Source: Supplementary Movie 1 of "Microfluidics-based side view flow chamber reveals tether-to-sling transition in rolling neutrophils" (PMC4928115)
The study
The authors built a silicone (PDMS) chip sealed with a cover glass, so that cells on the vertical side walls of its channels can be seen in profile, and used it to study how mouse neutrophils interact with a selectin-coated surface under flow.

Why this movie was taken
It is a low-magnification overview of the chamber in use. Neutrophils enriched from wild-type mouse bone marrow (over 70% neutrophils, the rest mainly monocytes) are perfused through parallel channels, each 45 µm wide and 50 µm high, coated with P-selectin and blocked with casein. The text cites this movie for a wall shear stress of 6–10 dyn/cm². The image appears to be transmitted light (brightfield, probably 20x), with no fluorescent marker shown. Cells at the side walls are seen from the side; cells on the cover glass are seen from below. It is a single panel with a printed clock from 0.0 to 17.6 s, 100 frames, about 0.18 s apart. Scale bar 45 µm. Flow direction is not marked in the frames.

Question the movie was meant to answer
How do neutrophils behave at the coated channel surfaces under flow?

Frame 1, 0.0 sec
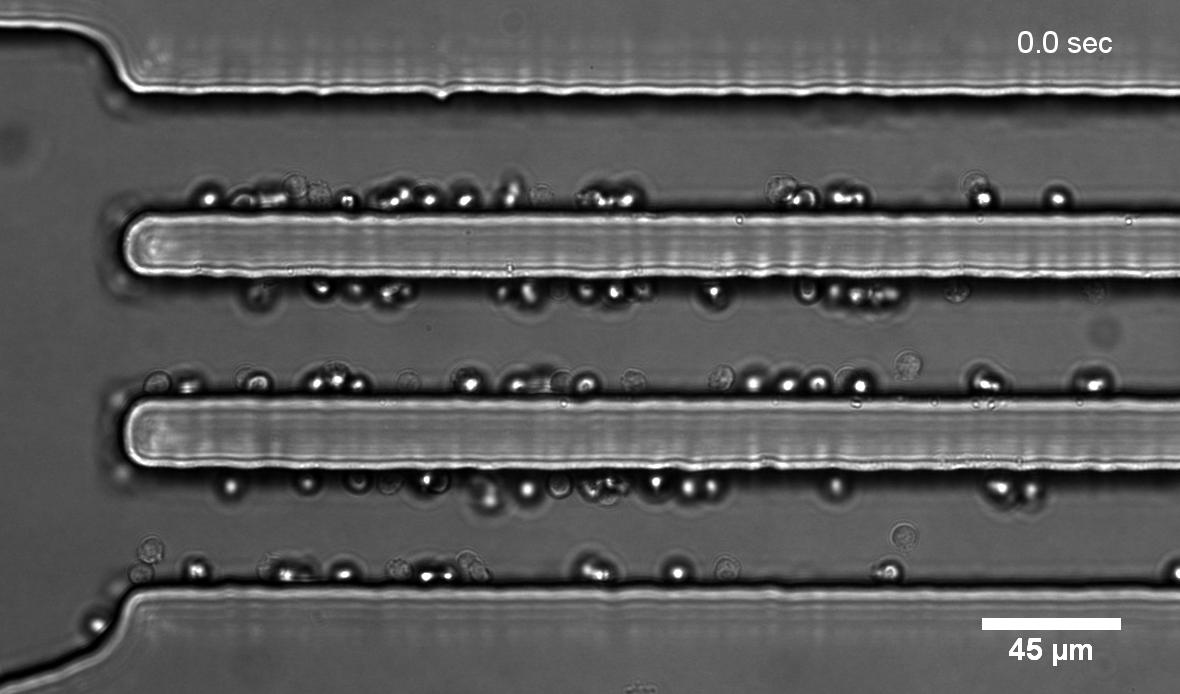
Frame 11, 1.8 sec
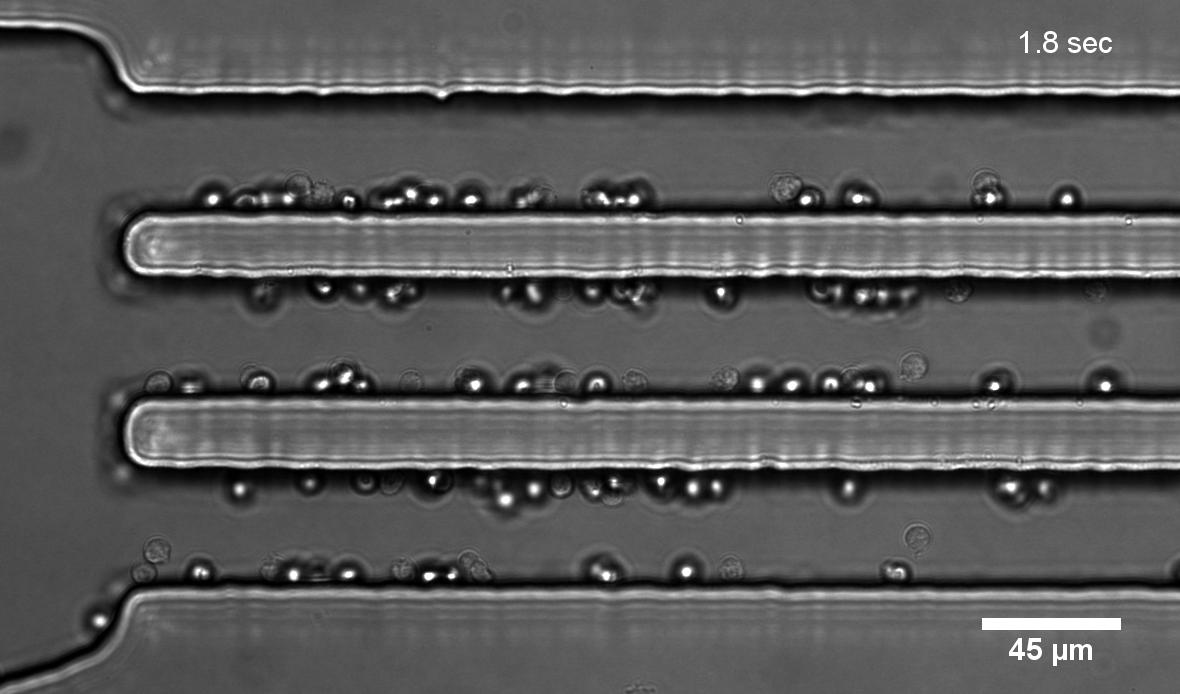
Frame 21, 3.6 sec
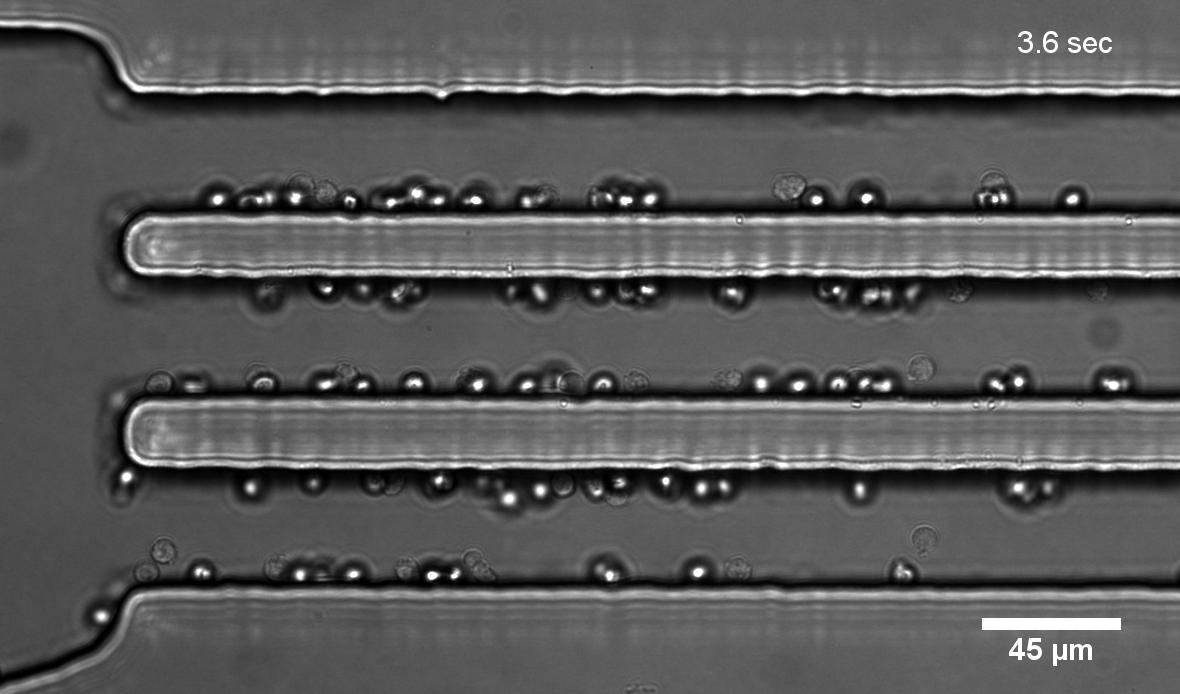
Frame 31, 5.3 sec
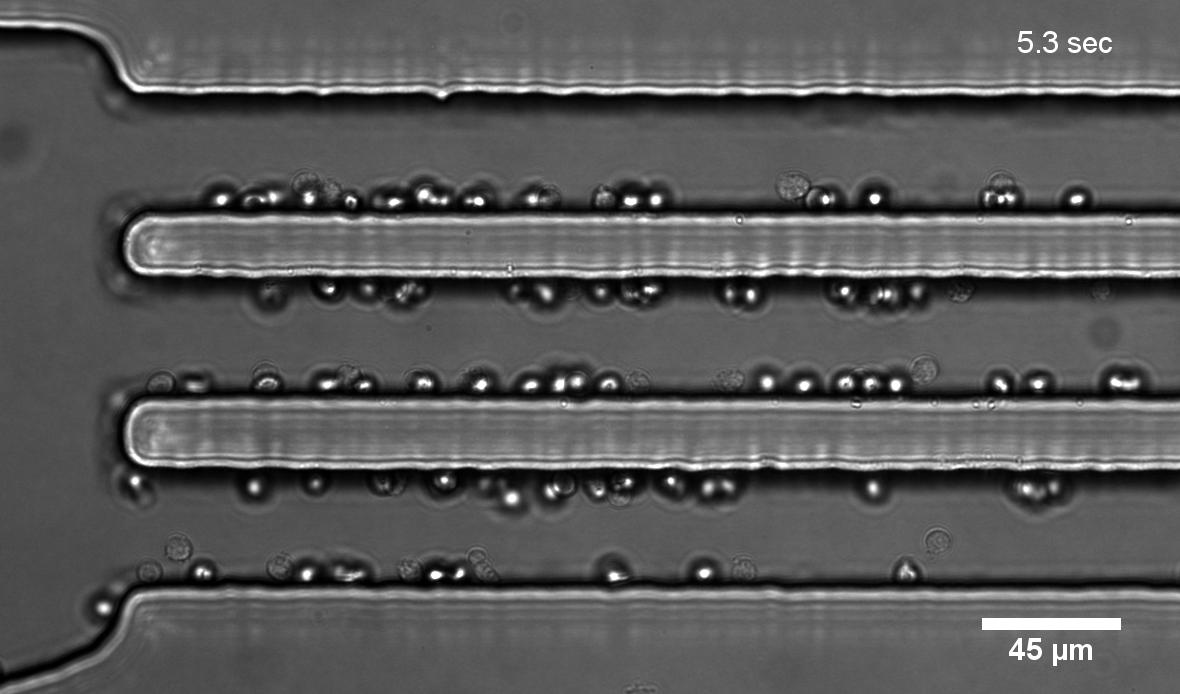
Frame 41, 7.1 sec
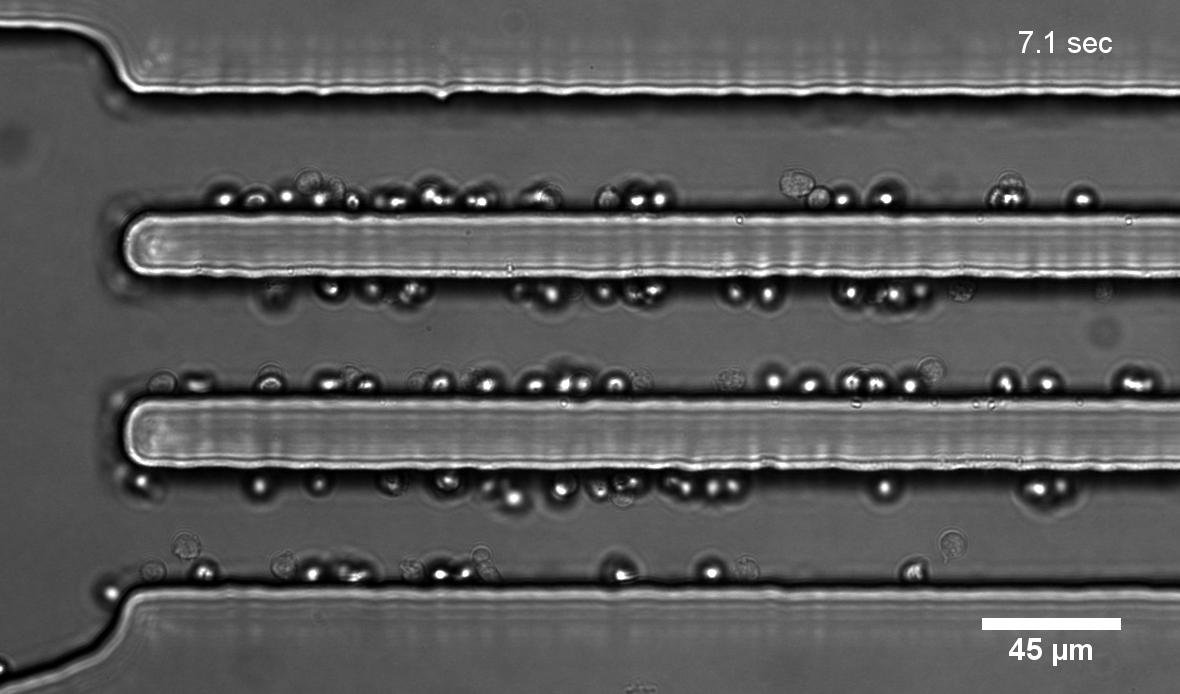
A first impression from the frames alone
A rolling cell is pushed sideways off its path, then travels locked abreast of a slower cell. Seen: a granular cell near the wall shifts about 5-6 µm across the channel, away from the wall, mainly between about 7 and 11 s, as it comes up to a smooth round cell. From about 12 s the two sit side by side across the flow, and both advance only about 4-5 µm to 17.6 s without one passing the other. Known: the outer cell should feel faster flow than one in the corner, and neutrophils can bind each other through L-selectin and PSGL-1. Inference: contact first deflected the cell, then adhesion between the cells may have held it back. This weakens the notes' view that contacts are too weak to lock cells together.

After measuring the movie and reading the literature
Rolling cell pivots around neighbour, then moves abreast
In one pair of cells, a cell rolling along the glass swung sideways around a slower cell it already seemed to touch and then moved beside it at the same slow pace, but the movie cannot tell whether the two were stuck together.

Two tests the adhesion claim needs cannot be run: there is no depth image and no blocking experiment for this pair. Two tests that could be run did not support a locked pair.

What is seen. In the top channel a sharp granular cell, by the authors' caption on the cover glass, lies upstream of a smaller smooth cell at the side wall. From 6.4 to 12 s it moves about 4 µm away from the wall and ends beside the smooth cell; both then advance about 3.6 µm at about 0.7 µm/s without passing. Wall marks are still. The reader's account needs one correction: the cells do not come together at 7 s. Their centre distance is 8.4-9.3 µm from frame 9, so they appear to touch earlier, although the smooth cell is partly hidden at first and its early position is extrapolated. The angle between the line of centres and the flow goes from about 32° to 83° while the granular cell reaches 3.1 µm/s, then it stalls.

How general. Three touching pairs were found by eye. All three turn outward; only this one is seen to stall abreast. The second is still turning at the end and the third becomes covered. Five other sharp glass cells shift outward by at most 2.0 µm in 5 s against 3.5 µm here, but they do wander sideways by up to 2.1 µm, so contact need not explain all the shift. The other three movies show single cells.

What is inferred. Mechanical contact explains the swing best, at about 80%. Adhesion between the cells is untested. Rotation of the cell's texture resembles a hinge during the swing, but comparison cells turn as much, and later the texture keeps turning while the pair does not. Step-by-step motion of the two cells is uncorrelated; a control shows that shared steps of 0.2 µm would have been detected and 0.1 µm might not. Slow rolling also happens without a touching partner in one or two of five cells, while three of five never go so slowly. Own tethers to the glass, with flow altered by the neighbour, are the more likely brake; adhesion between the cells stands at about 25%.

The source paper does not report contacts (all four figures). Leukocyte collisions with position-dependent shear (PMC3281875) and secondary tethering (PMC6527602) are known. What remains is one measured swing: modest interest, a new case of a known kind.

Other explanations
(1) Cell-cell adhesion (L-selectin/PSGL-1), about 25%. For: speeds match in tandem and abreast; the cell drops from 3.07 to 0.75 µm/s while lying outside its neighbour; all 3 pairs found stay together as far as they can be followed. Against: the texture turns 37° in frames 37-64 while the line of centres turns about 44°, but comparison cells turn up to 42° in 5 s, so this is no evidence for a hinge; from frame 64 to 100 the texture turns 24° more while the line of centres turns only about 8°, against a rigid hinge; 4-frame steps of the two cells are uncorrelated (r = -0.06). With a control, shared steps of 0.2 µm s.d. added to the data would give r = 0.71 (5-95% 0.48-0.83), and 0.1 µm only r = 0.35 (-0.32 to 0.60), so strong tight coupling of step size 0.2 µm or more is not seen, weaker coupling remains possible. (2) Own tethers to the glass, about 60% as the brake. For: slow rolling occurs without a touching partner (1 of 5 always, 1 of 5 sometimes); a trailing lobe appears on this cell and on 1 cell with no neighbour; bursts then slowing match tether breaks in the source paper. Against: 3 of 5 comparison cells are never as slow as 0.8 µm/s in a 5 s window; no tether is resolved here. (3) Different depths, only overlapping in projection, about 15%: smooth cell's rim is darker and less focused. (4) A wall cell clearing the pair at about frame 36 released the swing: timing only, n = 1. (5) Sideways pivot by off-centre tethers, which the source paper describes for single cells: may contribute; 2.04 µm outward in 1 of 5 comparison cells. (6) Drift or splice: rejected.

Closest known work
PMC3281875 (opened in passages) is the nearest: tumour cells approach, collide with, transiently join and leave adherent leukocytes, and local shear depends on relative position. Same: cell collision and position-dependent flow. Differs: tumour cell with leukocyte, on fibronectin; in the passages read there is no measured sideways swing and stall of two rolling cells. PMC6527602 (opened in passages): review of L-selectin/PSGL-1 secondary tethering between bystander and adherent leukocytes; same mechanism as rival 1, but about capture, not pivoting. PMC4928115 (source, opened): sideways pivoting of single cells by off-centre tethers, micro-jumps on tether break; no pairs. PMC1304286 could not be opened, an untested lead. Left as new: the measured angle, distance and speed course of one swing. Searches were limited to the open collection, and older collision papers are largely outside it.

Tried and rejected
Hinge test by texture rotation: no support, since comparison cells turn as much (up to 42° in 5 s). The first step-correlation result had no control; one was added. My earlier wording that three of three pairs travel locked is narrowed: the top-left pair is still turning at the end (about 15° to 56°, by eye), and the bottom pair (about 43° to 70° by frame 60) is then covered by a wall cell. Texture segmentation leaked into halos; ellipse fit missed the cell tip in frames 31-55, so its granular centres were not used; template centre drifted about 10 px by frame 100, so only rotation was used, with caution. Registration over moving cells gave false drift. First crop misplaced.

